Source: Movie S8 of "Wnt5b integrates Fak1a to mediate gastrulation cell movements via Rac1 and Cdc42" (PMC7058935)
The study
The authors test what the focal adhesion kinase Fak1a and the signal Wnt5b do in cell movements of the zebrafish gastrula, using morpholino knockdown, mRNA injection and mutants.

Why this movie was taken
Probably one of the DIC recordings of a living embryo at 75-90% epiboly, injected with 5 ng of either control morpholino N-25 or fak1a morpholino; which one is not known. The series filmed the front of the involuting prechordal plate or converging lateral cells; the visible cell front suggests the former, but this is unsure. Single greyscale panel, no fluorescent marker, 63x water objective. The white arrow is unlabelled; it may mark the anterior or animal-pole direction. If the match is right, frames are 10 s apart over 10 min. No scale bar.

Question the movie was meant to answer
How do the cells move during gastrulation, in speed, direction and protrusions?

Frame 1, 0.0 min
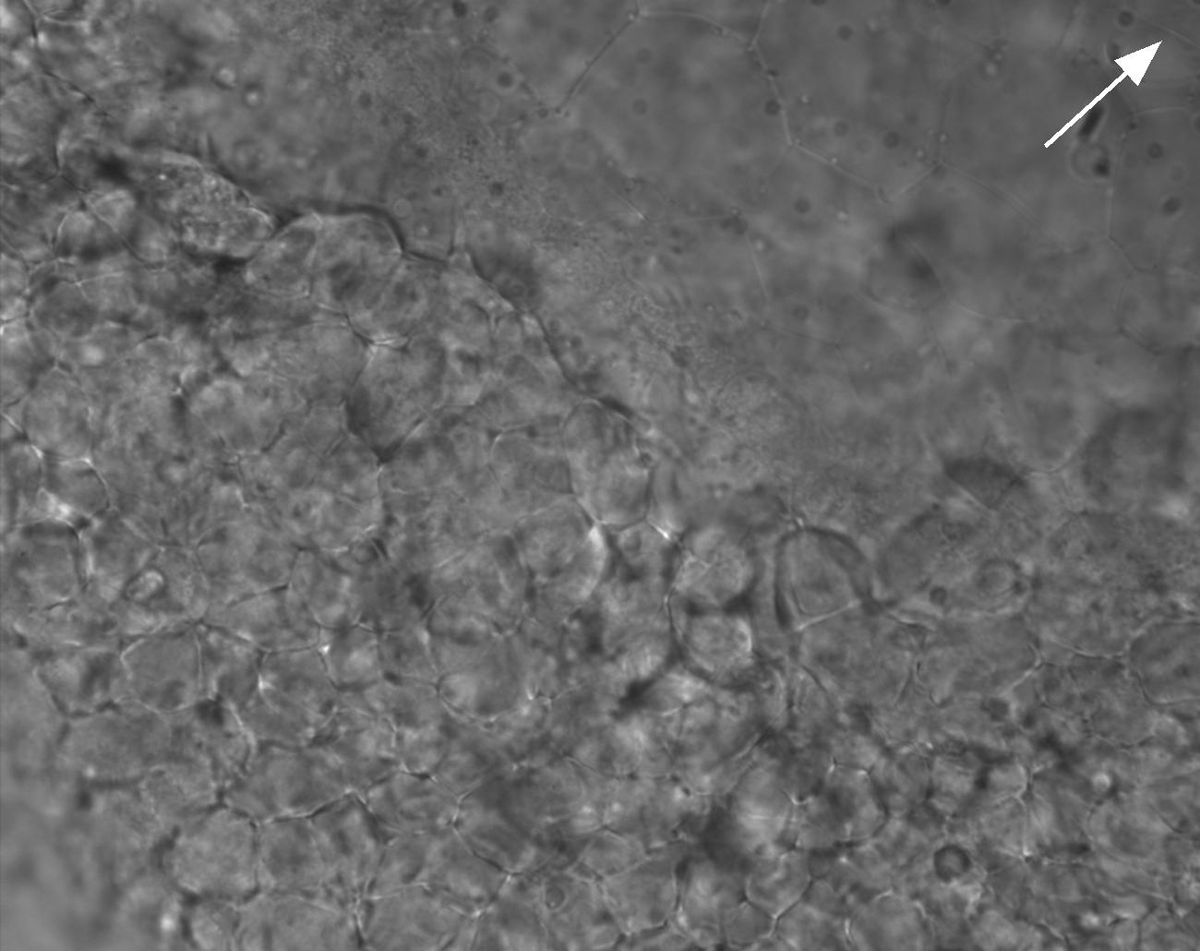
A sheet of internalised mesendoderm, probably the prechordal plate, is packed behind a leading edge and faces tissue it has not yet covered. In zebrafish gastrulae generally, these cells turn inward at the blastoderm margin, then migrate toward the animal pole between the overlying ectoderm and the yolk syncytial layer. They pull themselves forward with actin-rich protrusions while cadherin contacts keep them moving as a group. Fak1a would link integrin adhesions on extracellular matrix to the cytoskeleton, and Wnt5b helps orient and polarise movement, so losing Fak1a might alter speed, directional persistence or protrusions. Which morpholino this embryo received is unknown.

At the start the cells are rounded to polygonal and pressed tightly together, their borders showing by refractive contrast, which suggests a cohesive mass. The front is continuous along its upper stretch, whereas farther along it gives way to rounder cells with gaps between them, perhaps a looser contact zone. One front cell already holds out a thin spike about half a cell diameter long, probably an actin-based process. Ahead of the front lie a granular strip, possibly yolk syncytial cytoplasm, and very large, thin-bordered polygons that fit flat enveloping-layer cells. A dim patch just ahead of the front near the spike could be a flat cell edge or something in the yolk syncytial layer, such as a nucleus. The arrow, if it marks the animal pole, points the way the front should advance. One frame cannot show motion.

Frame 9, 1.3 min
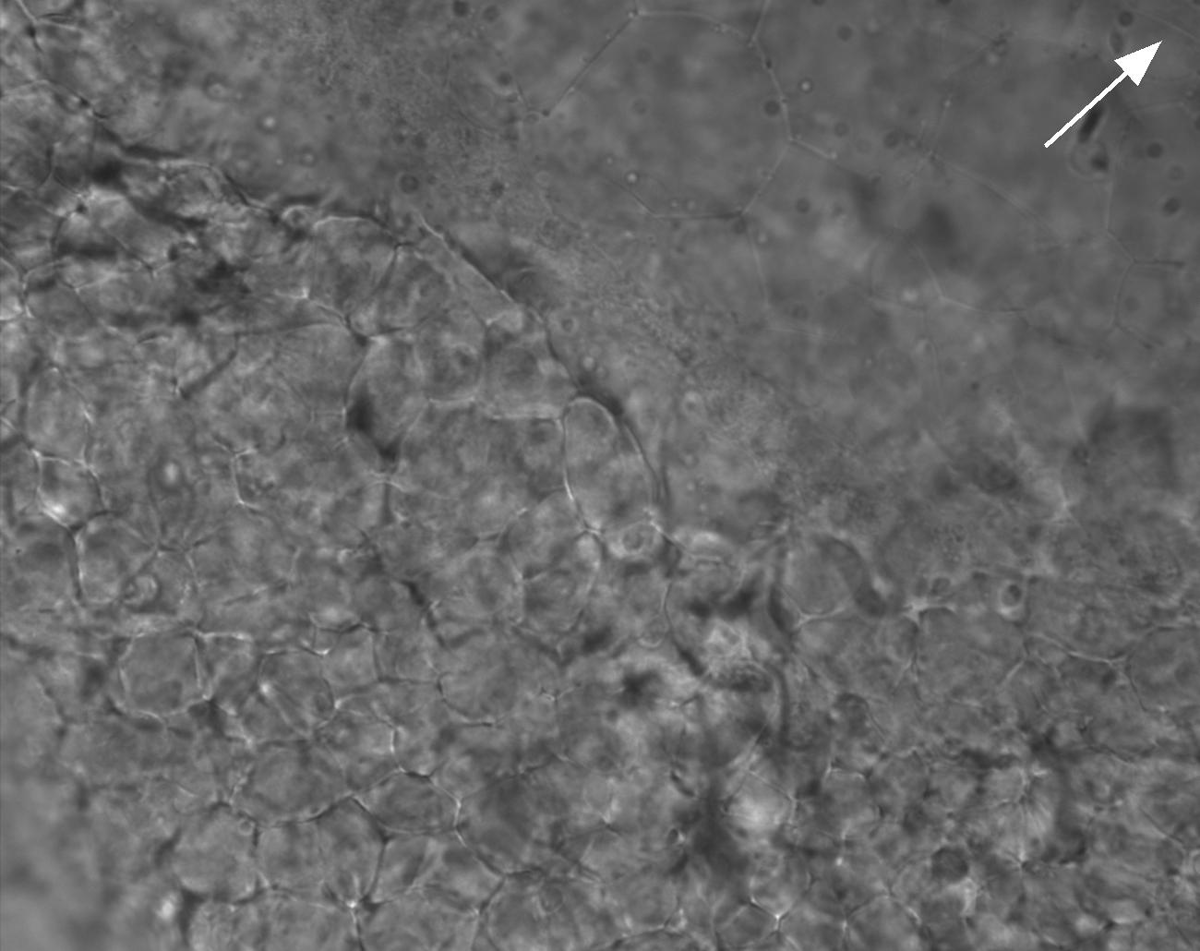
The leading cells are remodelling their edges faster than the sheet advances. The spike that stood up from one front cell at the start lengthens from about half to most of a cell diameter, and swings away from the arrow until, by 1.3 min, it lies along the margin almost at right angles to the arrow. A process standing free and pivoting on its base over more than a minute fits an actin-supported filopodium exploring the space ahead, but it ends up folded back on the front and shows no traction. Farther along, a front cell becomes a smooth oval lying along the margin, perhaps stretched between its neighbours. A small rounded profile with a darker centre comes into view behind it from about 0.3 min and stays, which suggests a small neighbouring cell, its centre perhaps the nucleus, rather than a bleb.

The two round cells in the looser zone lose their crisp outlines, through shape change or sinking out of focus. Most cells behind the front keep their neighbours, and net advance is barely detectable. The control prechordal plate front has been measured at about 2.3 µm/min (PMC4339552), so only a few micrometres, a small fraction of a cell diameter, are expected so far, and this does not indicate a Fak1a defect.

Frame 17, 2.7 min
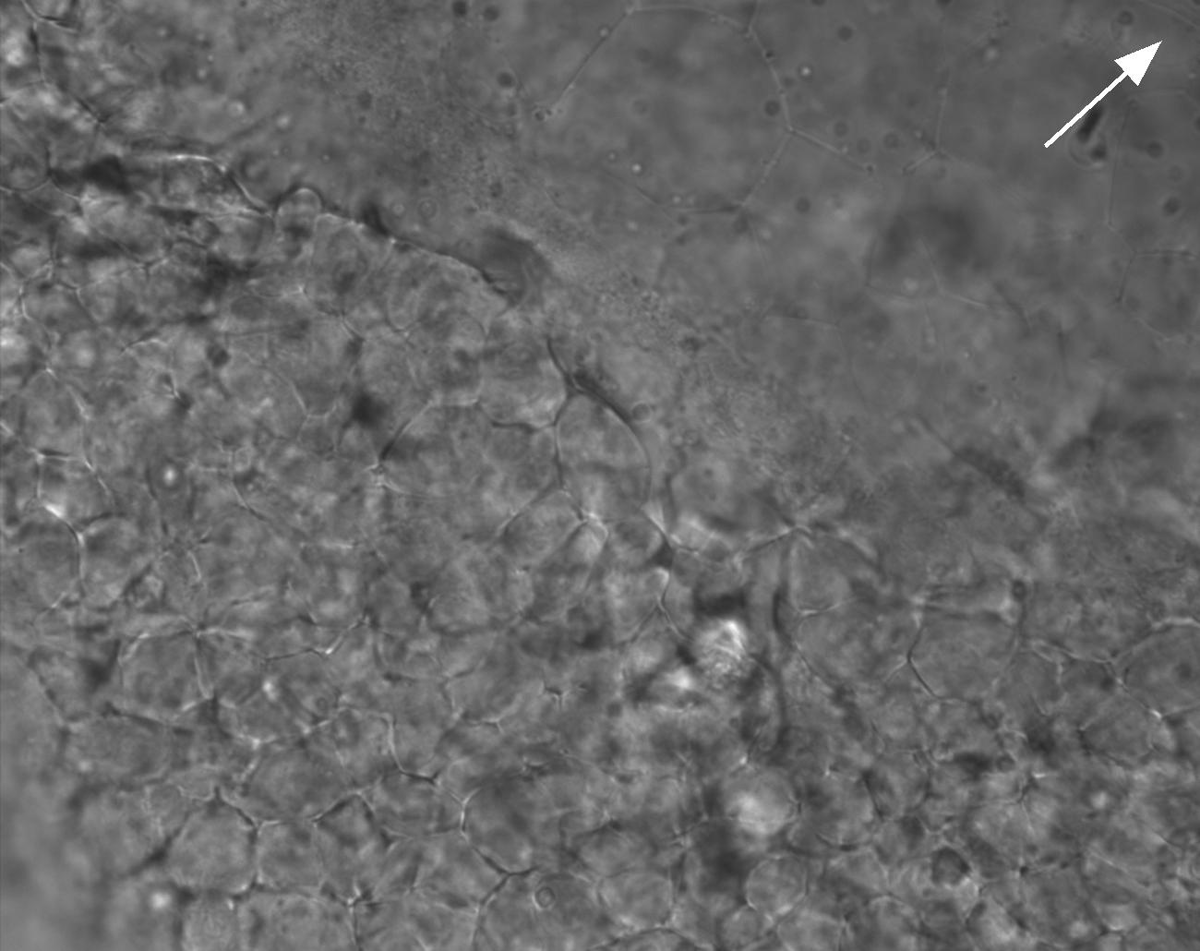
The front is smoothing its edge more than advancing. The spike that had folded onto the margin loses its tip by 1.5-1.7 min, and the front cells then share a continuous, gently curved border there. The cell has probably retracted the process or merged it into its margin, so the exploration produced no forward step.

The oval front cell broadens and meets its neighbours at sharper corners, consistent with changing tension along cadherin contacts. The small rounded profile behind it is still present, its dark centre blurring and returning, which supports a small neighbouring cell seen at varying focus over a bleb. In the looser zone, a border now links neighbouring cells, possibly a tightening contact. A rounded, granular cell there regains contrast, so its earlier fading was probably focal.

The dim patch just ahead of the front sharpens by about 2.0 min into a smooth dome nearly as wide as a deep cell, with granules beyond its outer edge. It lies outside the clear front border, so it is either a thin lamella under the front cells or a body in the yolk syncytial layer, perhaps a nucleus.

Neighbours behind mostly stay together, and the front has made no measurable advance, which says nothing yet about Fak1a.

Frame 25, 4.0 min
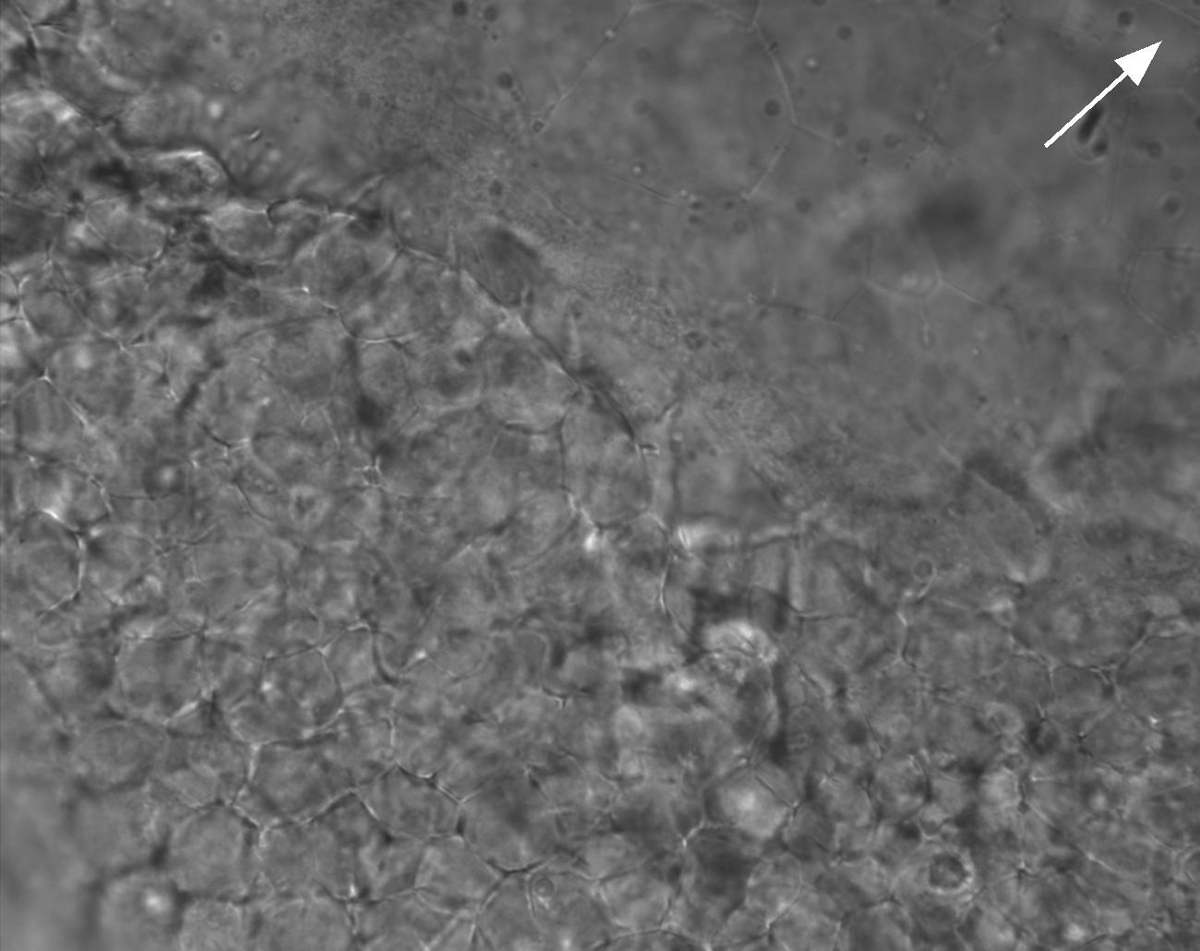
The front cells are probing ahead with small protrusions while the sheet itself barely advances. In the upper stretch, where the edge was smooth with one rounded knob, thin oblique processes appear from about 3.0-3.2 min, one arching over at its tip, and at 4.0 min a tapering one still points roughly along the arrow. These are probably actin-based, filopodium-like extensions feeling for matrix or neighbouring membrane.

Beside the oval front cell, a smooth, blunt profile emerges by 3.2 min and flattens into a nearly straight margin by 3.8 min. Its speed and smooth outline fit a bleb that is then reabsorbed or spreads into a broader lobe, although a change of focus could also reveal such an edge.

The notch above the oval cell is now bridged by a continuous border, suggesting that neighbours there share tension. The layers around the sheet are not still: since the start, enveloping-layer borders have slid about a quarter of a deep-cell diameter, obliquely to the arrow, and the granular yolk cytoplasm has shifted a smaller distance the same way, while the front and the deep junctions far behind it hold their places. The front is therefore standing still in the field and not even keeping up with the layers above and below it. This cannot identify the morpholino.

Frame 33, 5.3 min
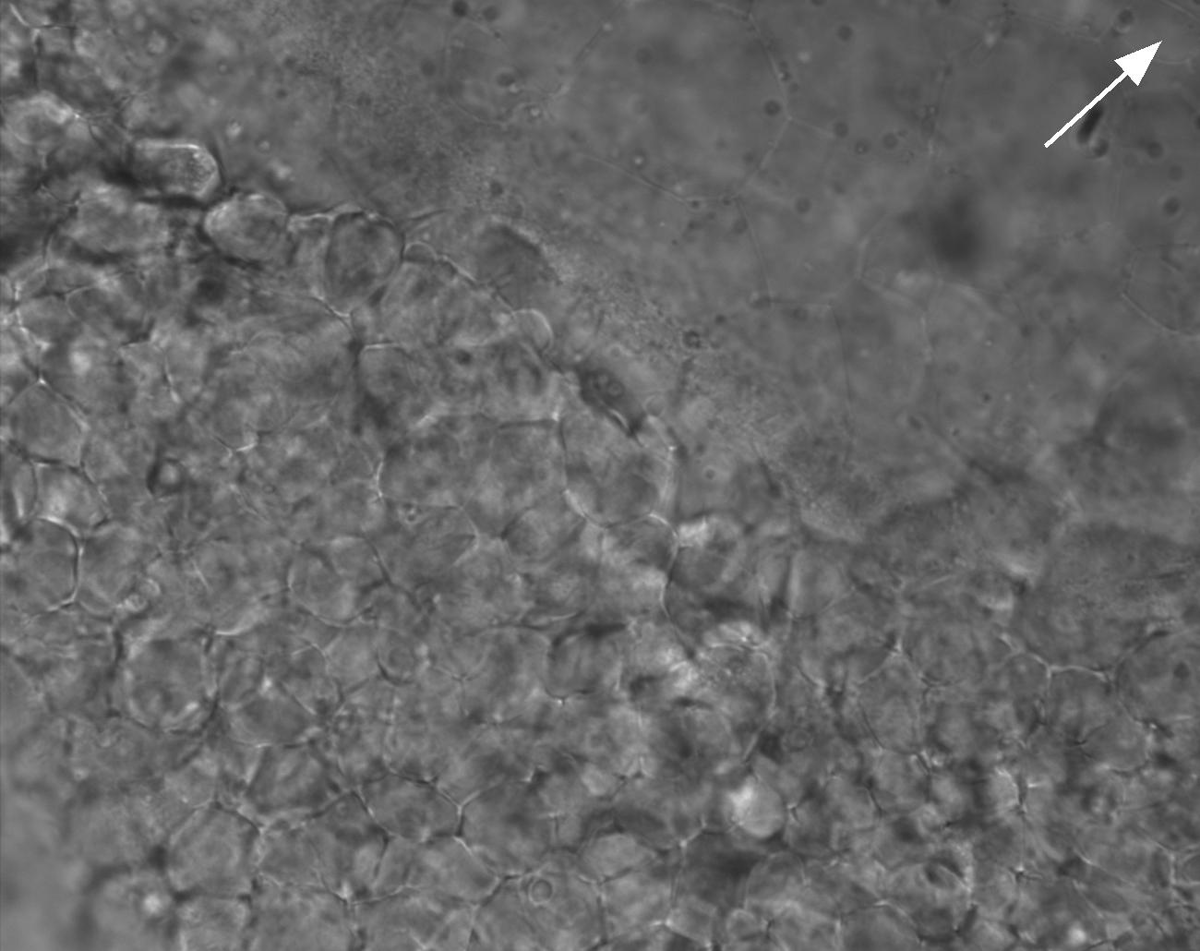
The front is still reshaping its edge rather than advancing: its cells stay at nearly the same positions while their outlines change. The tapering process seen at 4.0 min is lost from view, and only short, thin projections remain near that stretch, so any exploratory extension there was brief. By 5.3 min a smooth, rounded cap bulges from the margin farther along. Its shape suggests a bleb, pushed out by cell pressure where membrane detaches from the cortex, but having only just appeared it could also be a cell edge coming into focus.

Beside the oval front cell, a pale strip with a small rounded tip persists from about 4.5 to 5.2 min, then is bounded by a smooth outer border. This favours a broad lobe, or a thin neighbouring cell, over a bleb that was fully reabsorbed. Upper front cells look rounder, but enveloping-layer borders fade at the same time, so refocusing may explain this. Most cells behind keep their neighbours, consistent with lasting adhesion.

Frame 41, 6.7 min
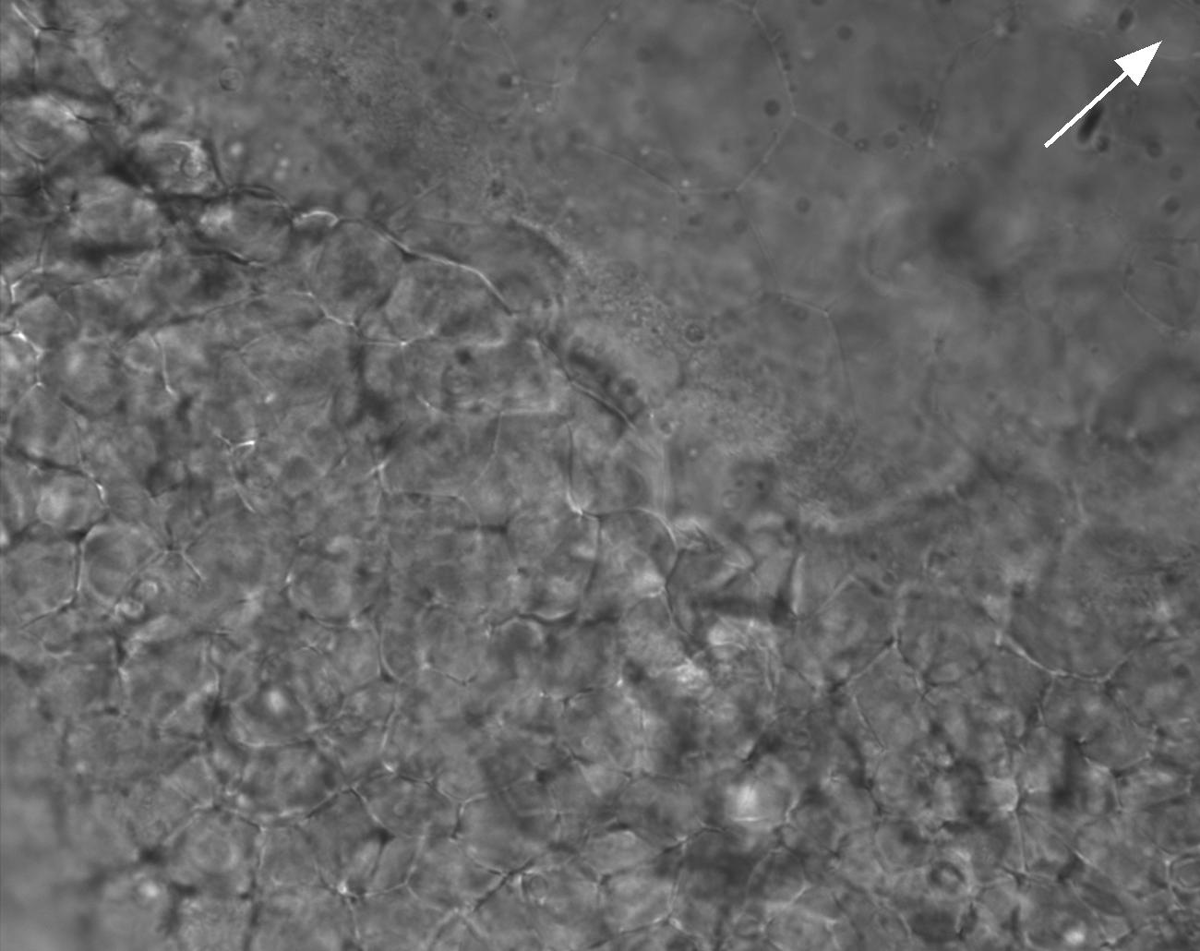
The front cells are pulling their edges into line rather than moving the sheet forward. At 5.3 min the upper front cells bulge separately with notches between them. From about 6.0 min a continuous, gently curved margin draws across several of them, and by 6.7 min it is sharp. Actin-myosin tension acting through cadherin contacts could do this, or thin lobes could be spreading over the notches. Some deeper outlines fade over the same interval, so part of this margin may instead be a different level of the same cells.

The rounded cap seen at 5.3 min is already flattening at 5.5 min and gone by 5.7 min. So short a life, some 20 s, fits a bleb retracting, though refocusing could also hide it. Beside the oval front cell, by contrast, the pale strip fills out into a broad, smooth lobe by about 6.2 min and is still there at 6.7 min, as a longer-lived protrusion or thin neighbouring cell would be. A smaller blunt cap rises between two upper front cells by 6.5 min. The thin projections beside them shift and fade within tens of seconds, suggesting unstable probing without visible traction.

The cells behind mostly keep their positions, and net advance remains undetectable.

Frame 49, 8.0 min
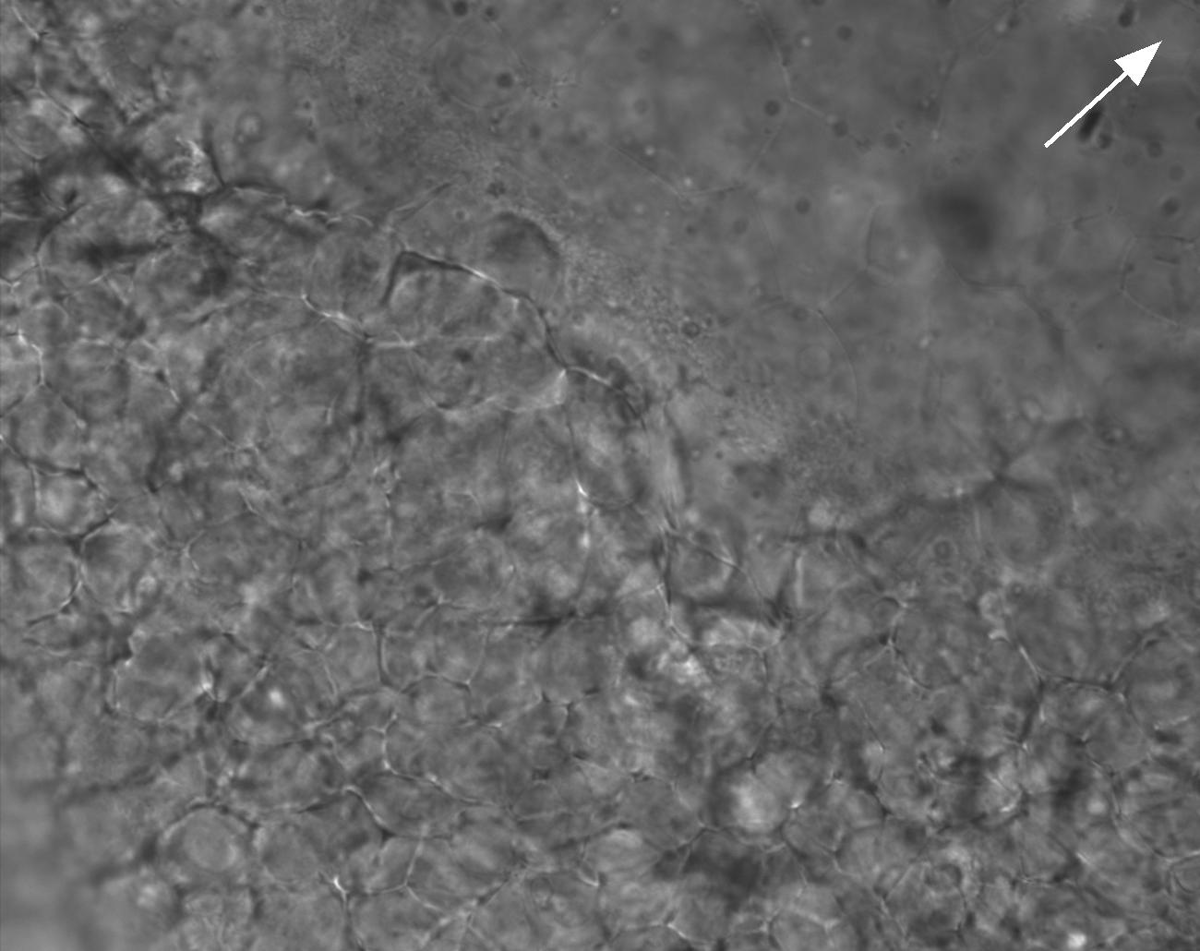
The front cells are rebuilding their contacts, still with little net advance. The smooth dome ahead of one upper front cell, visible in outline since early in the recording, now shows most of a round disc almost as wide as a deep cell. It shifts by about a fifth of its own width in the direction in which the granular yolk cytoplasm and enveloping layer are moving, while the front border behind it stays put. A body carried with the granules and not with the cells is probably a yolk syncytial nucleus; a lamella of the front cell is less likely. A thin process nearby, from the upper front, points roughly along the arrow.

The continuous margin noted at 6.7 min survives sharply over the cell behind this disc but breaks up toward its neighbours, so the tension cable I suggested is unlikely to span the whole stretch.

In the looser zone, the curved junction between front cells blurs from 7.2 min and small beads, possibly blebs, line it at 7.5 min. By 8.0 min a straighter chain of borders runs there, and a pointed fold beside it gives way to a rounded cell profile. Cells may be adjusting their cadherin contacts, but neighbour exchange is not demonstrated.

